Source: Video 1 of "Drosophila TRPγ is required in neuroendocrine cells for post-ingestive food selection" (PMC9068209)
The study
The authors use Drosophila mutants to ask whether TRP channels, TRPγ in particular, affect how fed and starved flies choose between sugars: D-glucose (nutritive) and L-glucose (sweeter, not metabolizable). As part of this they check peripheral taste and the movement of the proboscis.

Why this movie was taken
It is the control for a proboscis extension assay; a companion movie shows a trpγ mutant. One control fly (control strain w1118), starved for 18 hr, is held in a cut pipette tip with only its head outside. By the method, flies are first given water until they no longer respond to it; then a Kimwipe wick soaked in sugar, here 200 mM L-glucose, is touched to the labellum (the fly tongue), up to three times. Single view through a stereomicroscope with a colour camera; no fluorescent marker. Videos for timing were recorded at 8 frames/s (125 ms), then cropped and re-encoded, so the real interval between frames of this file is unsure. No clock or scale bar.

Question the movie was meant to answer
What, if anything, does the fly's proboscis do when the sugar is presented, and with what timing and form of movement?

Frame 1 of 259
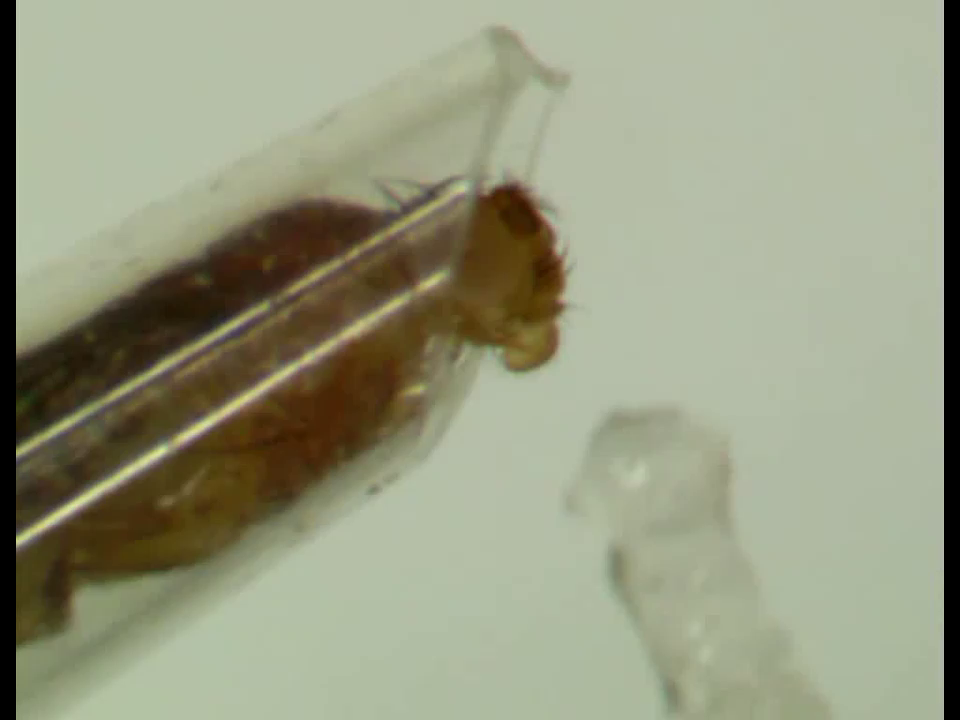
The system is the fly's sugar-to-proboscis reflex. Taste bristles on the labellum, the paired pads at the tip of the proboscis, house gustatory neurons. From other work, sweet-sensing neurons carry Gr64-family and Gr5a receptors and project to the subesophageal zone in the brain. Circuits there drive motor neurons whose muscles swing out the rostrum, unfold the haustellum, and spread the labellar lobes. Starvation is known to raise the gain of this pathway, partly through dopamine, so a hungry fly extends to sugar that a fed one may ignore. L-glucose isolates the taste step: it tastes sweet but cannot be metabolized, so any quick extension should reflect peripheral taste and motor output rather than caloric value. As a control, this fly sets the normal form and timing for comparison with the trpγ mutant.

At present the reflex is at rest. The proboscis is folded against the underside of the head, with only the pale, rounded labellum protruding below the face, and the sugar-soaked wick is still clearly separated from it. Sugar has no contact route to the bristles yet, so this posture serves as the pre-stimulus baseline. The tip confines the legs, leaving the labellum as the main taste organ within reach.

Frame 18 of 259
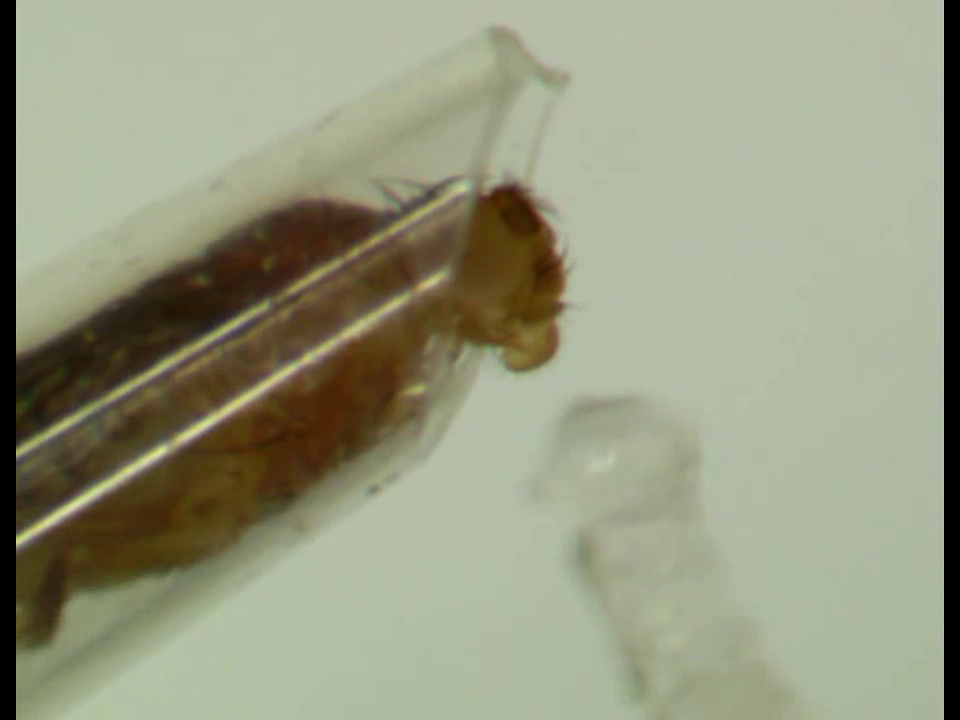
The feeding reflex is still at rest: the sugar wick has moved a little closer to the labellum, but a clear gap remains and the proboscis stays folded, with the labellum keeping the same position and rounded shape under the face. Sweet neurons detect sugar through a pore at each bristle tip, and sugar is not volatile, so the L-glucose still cannot reach its receptors. Without that input, the motor neurons that lift the rostrum are probably not being driven.

The lack of movement is useful evidence: so far, neither seeing the wick approach nor any humidity around it has been enough to trigger extension in this starved fly. That makes a later extension on contact easier to attribute to the wick touching the labellum, though touch and residual water sensing would still have to be separated from sweetness. Some successive frames look like repeats, so frame counts may not give a true latency.

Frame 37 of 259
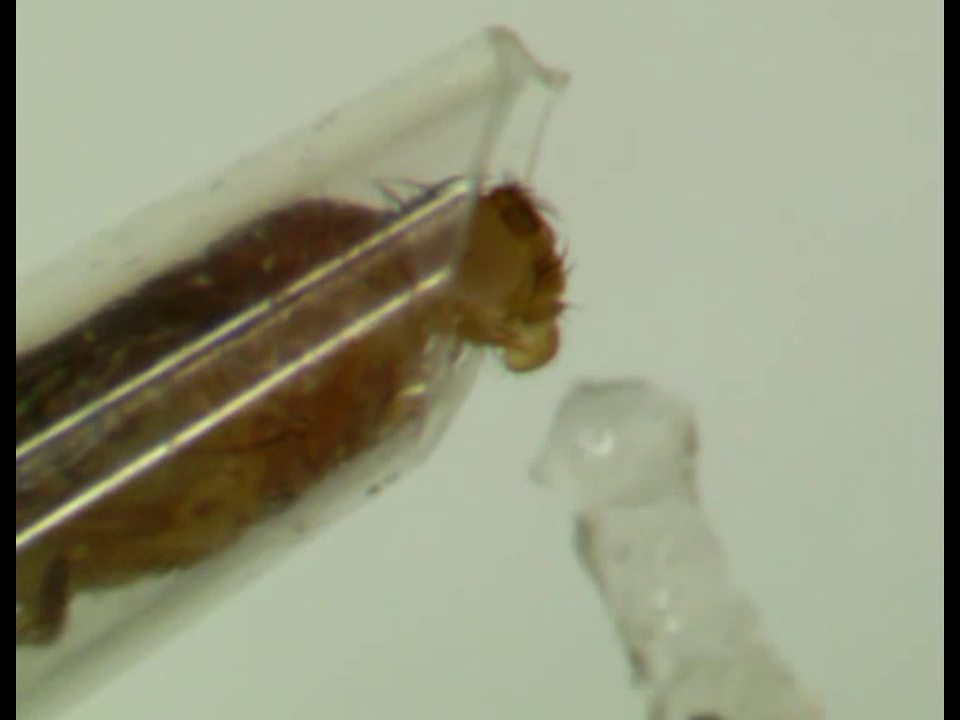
The feeding reflex has not started. The labellum stays closed and tucked under the face while the wick comes slightly nearer, still across a clear gap, so the bristles have had no L-glucose to taste. The wick has also sharpened to about the same focus as the head, which suggests it now lies near the labellum's depth and that the gap is real.

The proboscis makes no partial lift or spreading of its lobes across this interval, so this hungry fly is not extending spontaneously. In other work, starvation mainly makes the pathway more responsive to sweet input, and the rostrum motor neurons stay largely quiet until taste drives them; a still proboscis fits that, though muscle tone too weak to move it would not show here. This steady baseline should make even a small first lift at contact readable.

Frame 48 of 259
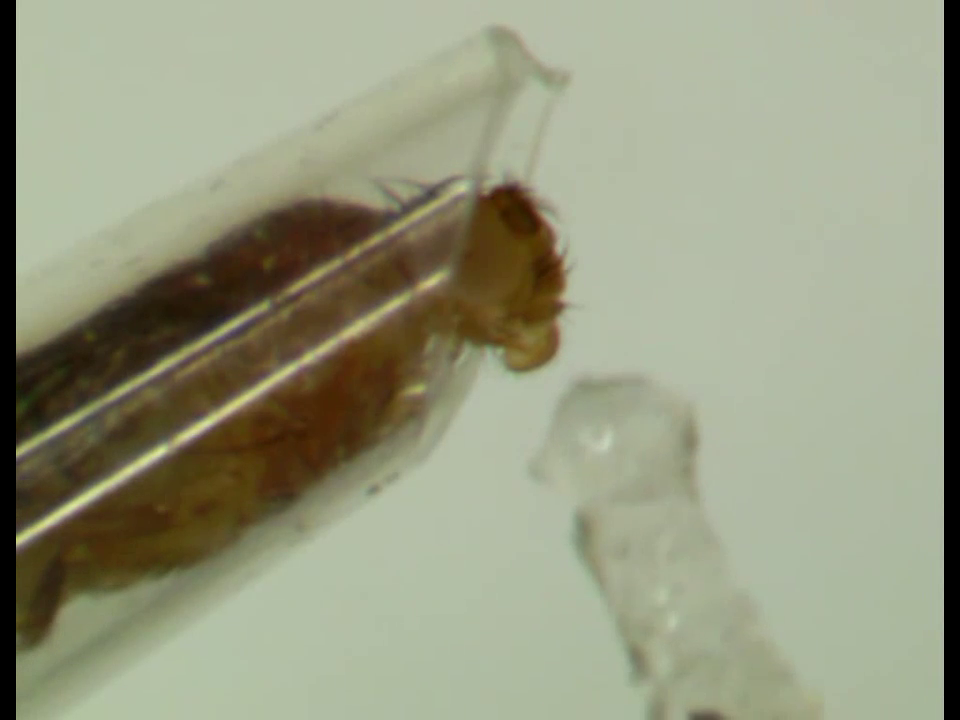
The feeding reflex is still at rest, but the fly is active elsewhere. The labellum stays closed and tucked under the face and the wick pauses across the same gap, so L-glucose still has no route to the taste bristles. Inside the pipette tip, a dark appendage on the underside, probably part of a leg, swings and the neighbouring body wall shifts slightly. It holds still for most of the interval and then moves abruptly at the end, while the head and proboscis keep their position.

This small movement shows that the fly is alive and can drive some body muscles, so its folded proboscis is not explained by whole-body paralysis. It is probably a spontaneous movement or a struggle against confinement, driven by ventral nerve cord motor circuits separate from the proboscis motor neurons in the subesophageal zone. With no sugar contact, nothing links it to taste.

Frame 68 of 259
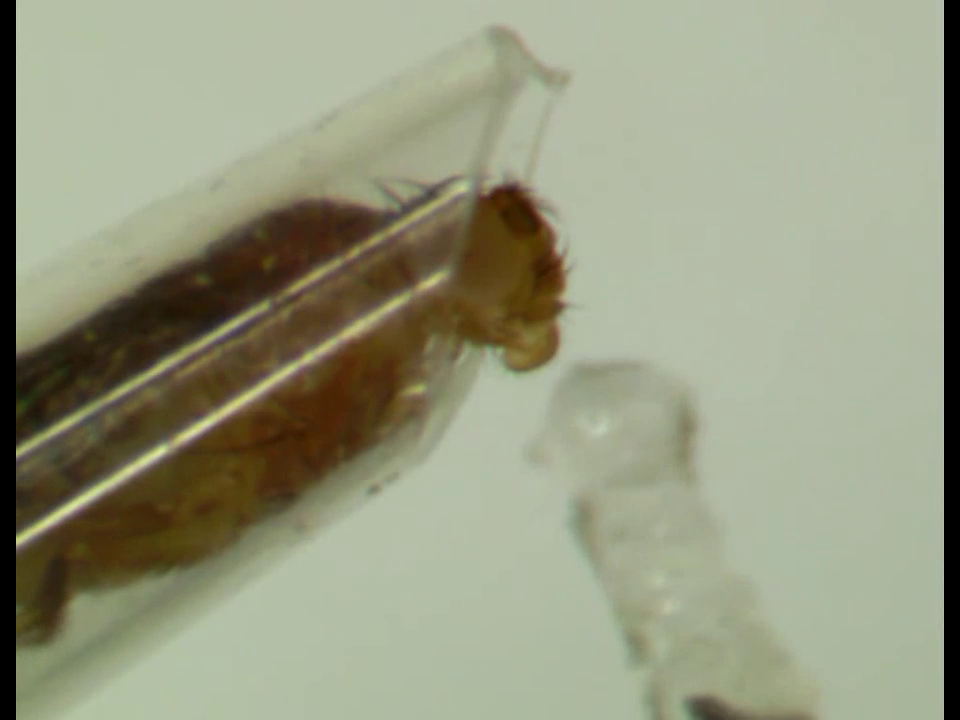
The feeding reflex stays at rest as the wick pauses, then advances to within a fraction of a labellum's width. The labellum remains closed and tucked beneath the face, with no lift of the rostrum or parting of its lobes, so even this close approach has not visibly triggered extension in the hungry fly.

The gap is now small enough for the taste bristles to matter. They project beyond the soft labellar pads and carry their pore at the tip, so the longest could meet the sugar before the pads do. They are not resolved here, so visible contact between pad and wick may slightly postdate the true start of the stimulus. The unmoved proboscis gives no sign that this has happened yet. The wick's outline has softened a little, so its depth match with the labellum is less certain than before, and the true separation could be larger than it looks.

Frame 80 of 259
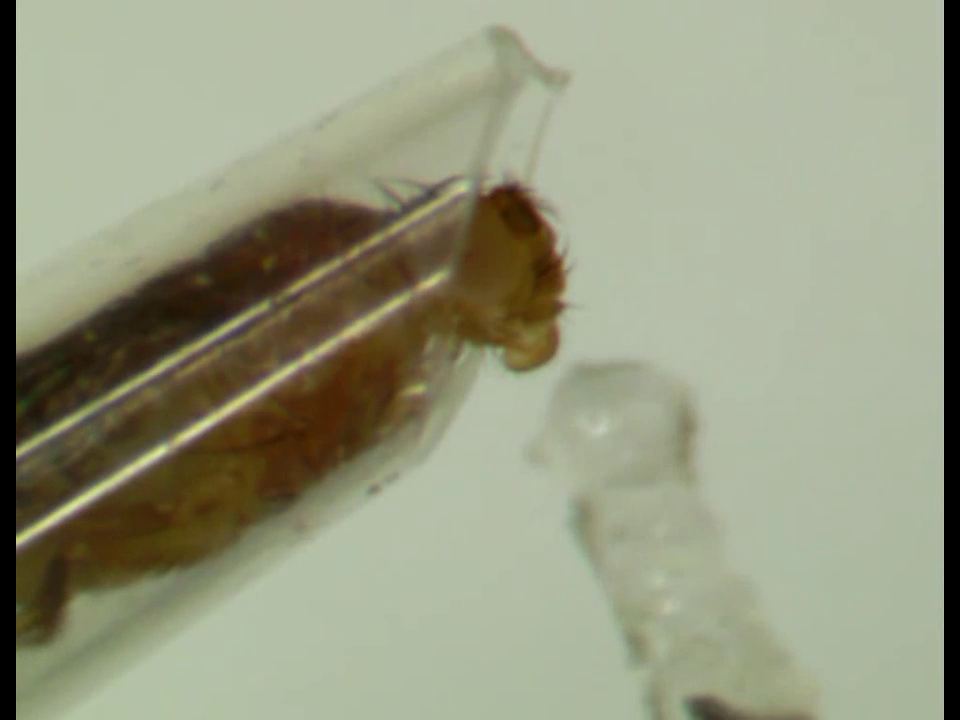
The feeding reflex does not visibly change. The labellum stays closed and tucked under the face while the wick holds its position across the same narrow gap, and the body and the appendage inside the tip are still too.

This pause bears on the earlier concern that the longest taste bristles might already be touching sugar. In other work, starved flies usually begin extending within a fraction of a second of sweet contact, so continued stillness makes effective contact less likely, and the bristles are probably still short of the wick. It is not proof: contact with only one or two bristles could leave sweet input below the threshold for the rostrum motor neurons, and if these near-identical frames are repeats, the real wait may be too brief to exclude a response still on its way. The proboscis therefore remains at baseline, with nearness of the wick alone producing no visible extension.

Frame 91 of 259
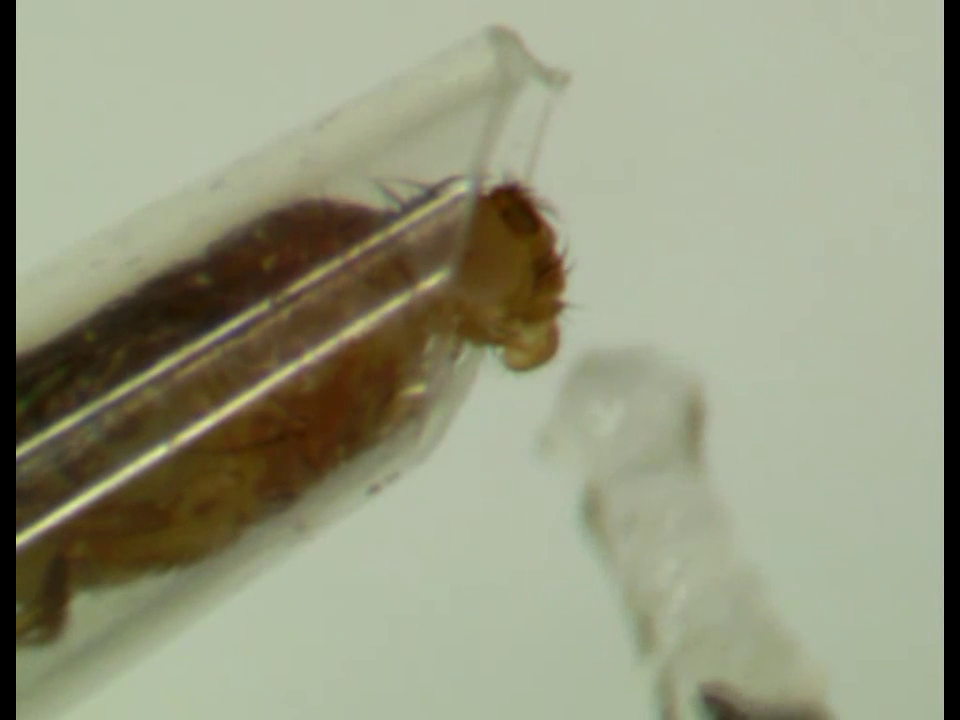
The feeding reflex remains at rest: the labellum stays closed and folded under the face, and the head does not turn toward the wick. The wick shifts slightly alongside the labellum early in the interval and then holds still. It also becomes more blurred while the fly stays equally sharp, so it has probably moved out of the labellum's depth. The two may now be further apart than their outlines suggest.

This favours the view that the taste bristles have not met the sugar. The stillness therefore says little about how sensitive this fly's sweet neurons are, because the reflex probably has not been tested yet. It does extend the baseline: a nearby moving object has not triggered extension or any visible orienting of the head. This fits a reflex gated by contact taste, although a visual response too weak to move the head or proboscis would go unseen.

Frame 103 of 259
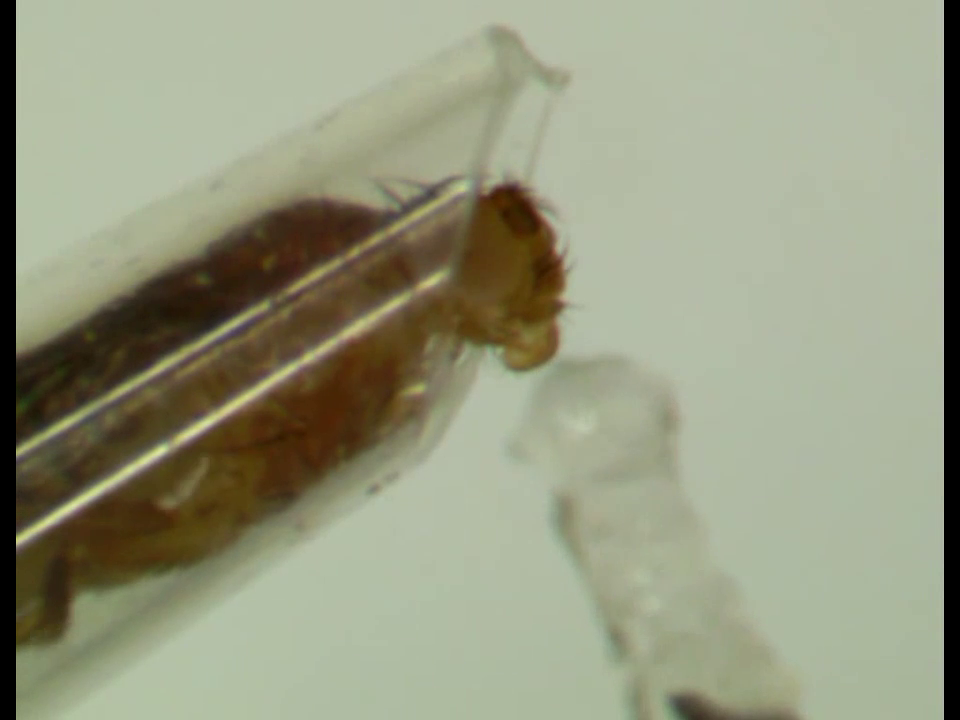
The feeding reflex is still at rest, but the sugar is now almost at the taste bristles. The wick moves in beneath the labellum in small steps, leaving only a sliver of a gap, and its outline sharpens modestly, so it has probably come back toward the labellum's depth. The labellum stays closed and folded, with no lift of the rostrum or parting of the lobes. The longest bristles could already be grazing the sugar, but a single view cannot show this. If they are, the sweet input has either not reached the threshold for the rostrum motor neurons or arrived too recently for a response to be visible.

Inside the tip, a pale sliver opens along the underside of the body at the end of the interval, probably a gap between limb and body, and the dark appendage shifts slightly. A leg has probably moved again, as it did earlier, without the head or proboscis joining in. Its timing beside the wick's approach does not show that taste caused it.

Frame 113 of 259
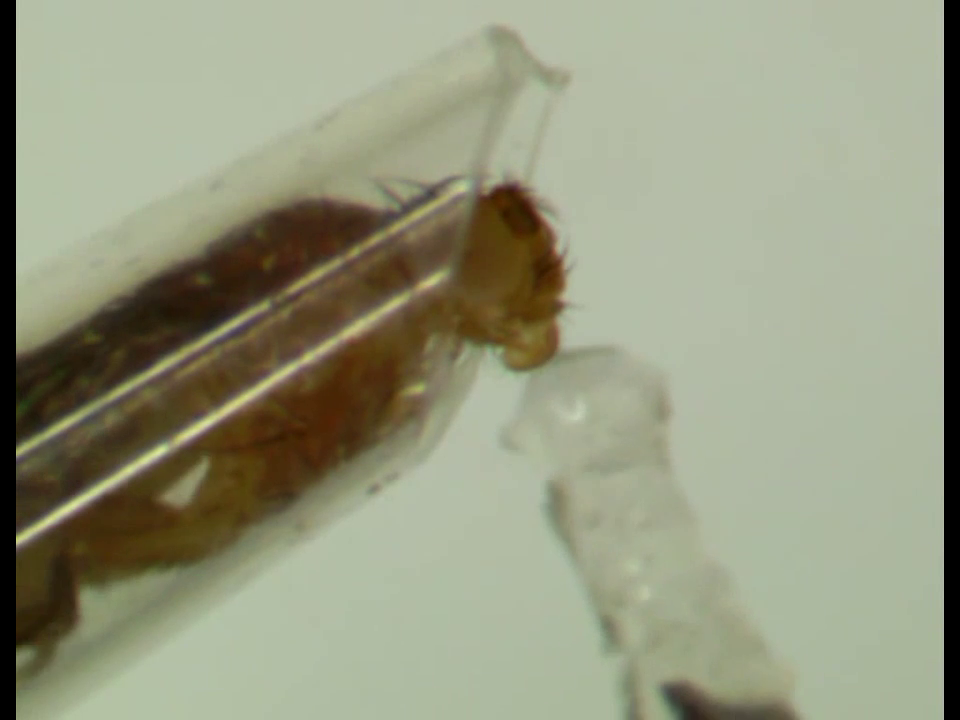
The proboscis is still folded, but the sugar may now have reached the taste bristles. In a single step at the end of the interval, the wick rises until its edge meets or overlaps the lower rim of the labellum. One view cannot prove contact, but this is the best candidate so far for the start of the stimulus. The labellum has not lifted or parted its lobes. That is expected if L-glucose has only just arrived, because receptor firing, relay through the subesophageal zone and muscle contraction all take time.

In the same step the fly makes its largest leg movement so far inside the tip: the gap between limb and body widens into a clear triangle and the dark appendage shows more of its length. Everything was unchanged until this jump, probably through repeated frames, so the order of leg movement and contact cannot be resolved. Smaller leg movements occurred earlier without contact, and this gap had begun to open before the wick met the labellum, which argues against assuming a taste response.

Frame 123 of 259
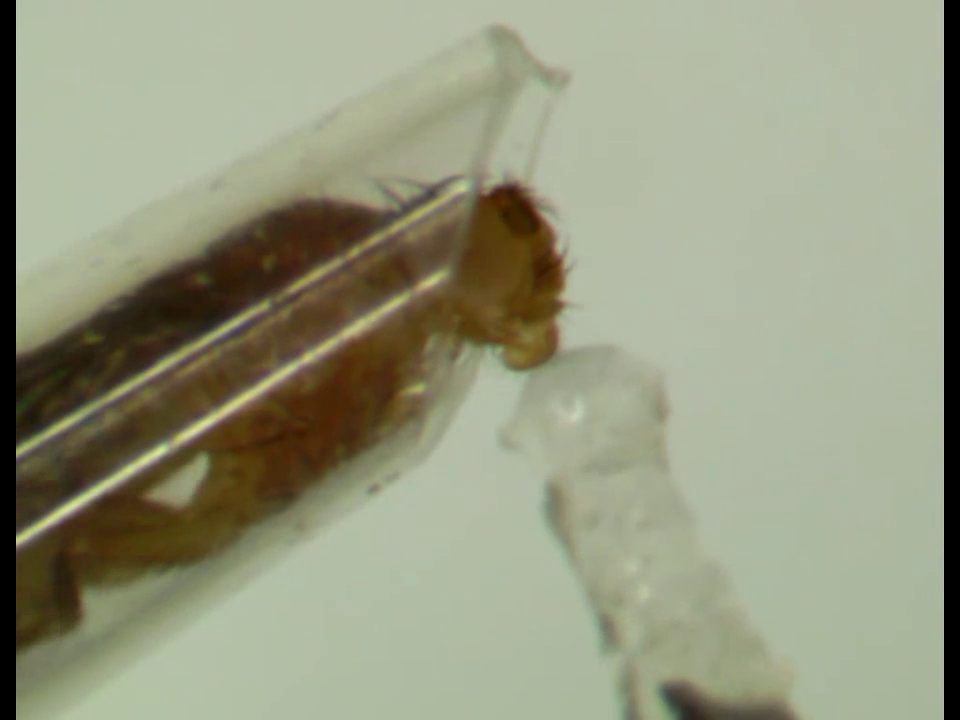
The proboscis has not responded yet, although the sugar is probably at the taste bristles. The wick's edge still meets or overlaps the lower rim of the labellum and has edged up very slightly, while the labellum stays closed and the rostrum is not lifted. Everything is unchanged until a single step at the end, so this long run of frames probably holds only one new view of the fly. The apparent wait since contact therefore cannot be read as a slow or failed reflex: L-glucose signals may still be on their way through the subesophageal zone, or too few bristles may be touching to reach threshold.

In that step the legs keep moving: the gap between limb and body widens further, and the dark appendage draws up. Leg motor circuits are thus active over at least two steps around the likely contact. This could be a reaction to touch or taste, but continued struggling explains it equally well.

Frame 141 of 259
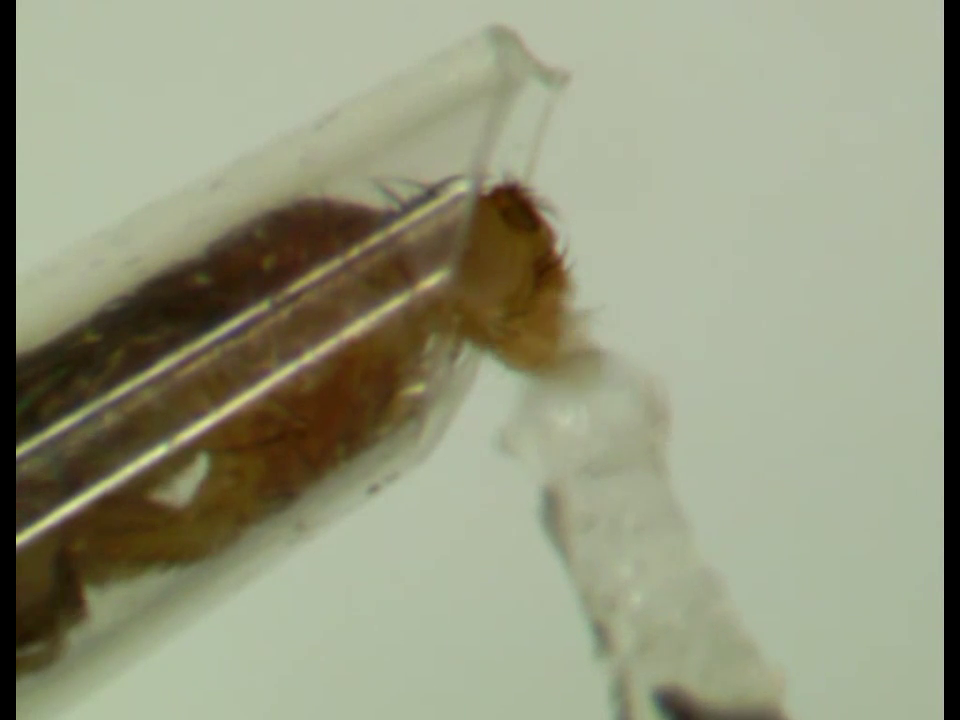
The feeding reflex fires: the starved fly swings its proboscis out onto the sugar wick. The labellum stays folded for about the first two-thirds of the interval. Then, in one step, the rounded pad leaves its place under the face and a broad, pale cone, probably the rostrum leading into the haustellum, extends to the wick. Its tip is blurred and overlaps the wick, so the lobes cannot be seen to spread. The wick barely moves, so the fly closes the distance itself.

Sweet neurons have probably driven the rostrum motor neurons past threshold. Because L-glucose cannot be metabolized, and the fly had been given water until it stopped responding, taste is the likeliest trigger, though touch is not excluded. Extension follows the first apparent contact by only about two new views, which supports that contact as the start and argues against a failed reflex. The lift seen so far fits within one camera step; the unchanging blur after it is probably that one view repeated, so it does not show a held posture or a finished extension. The legs also shift, as before.

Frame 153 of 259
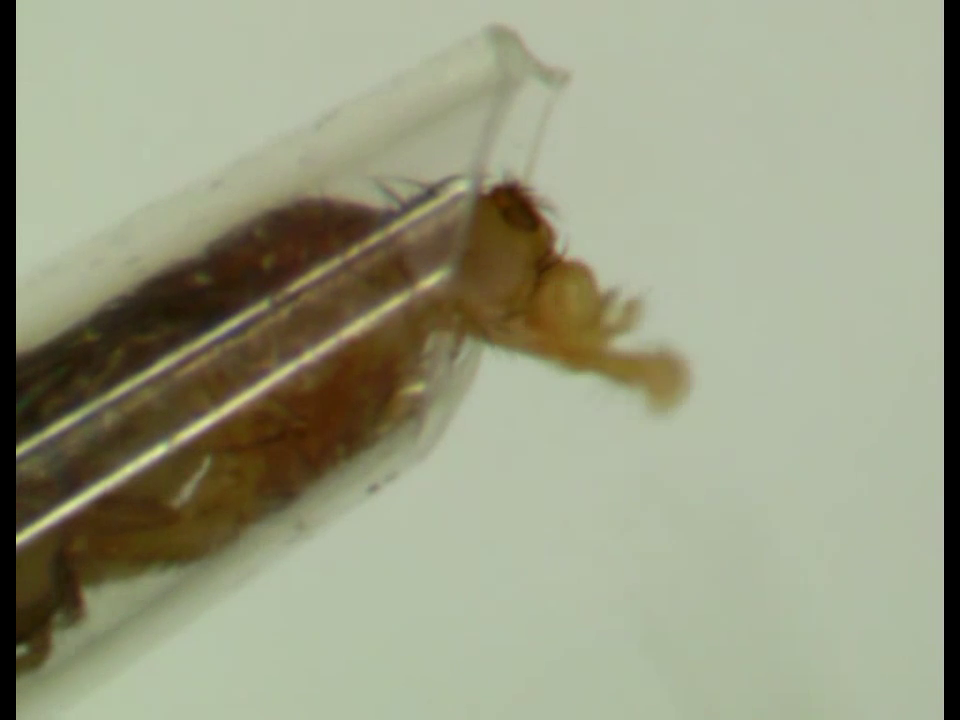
The fly extends its proboscis from the base outward, and it stays out as the sugar is taken away. In one early step the rostrum pushes further out, bringing the maxillary palps and the rounded front of the rostrum clear of the face, while the tip still meets the wick, which has shifted slightly and lost focus. That view holds until the end, when the wick disappears and the haustellum is revealed as a slender stalk tipped by a rounded labellum that reaches clearly further forward. The haustellum probably unfolded in this last step, though the wick may have hidden or held back its tip before.

This order, base first and outer segment later, fits what is known for sugar-evoked extension, where the rostrum lifts, the haustellum extends, and then the labellum extends and spreads, each under its own motor neurons (PMC5315463). An organised form that outlasts the wick also argues against the wick dragging the mouthparts. Lobe spreading cannot be judged from this side. Persistence may reflect sugar left on the bristles, lingering activity in feeding circuits, or simply too little time to retract. The gap beside the leg narrows, so the legs are still moving.

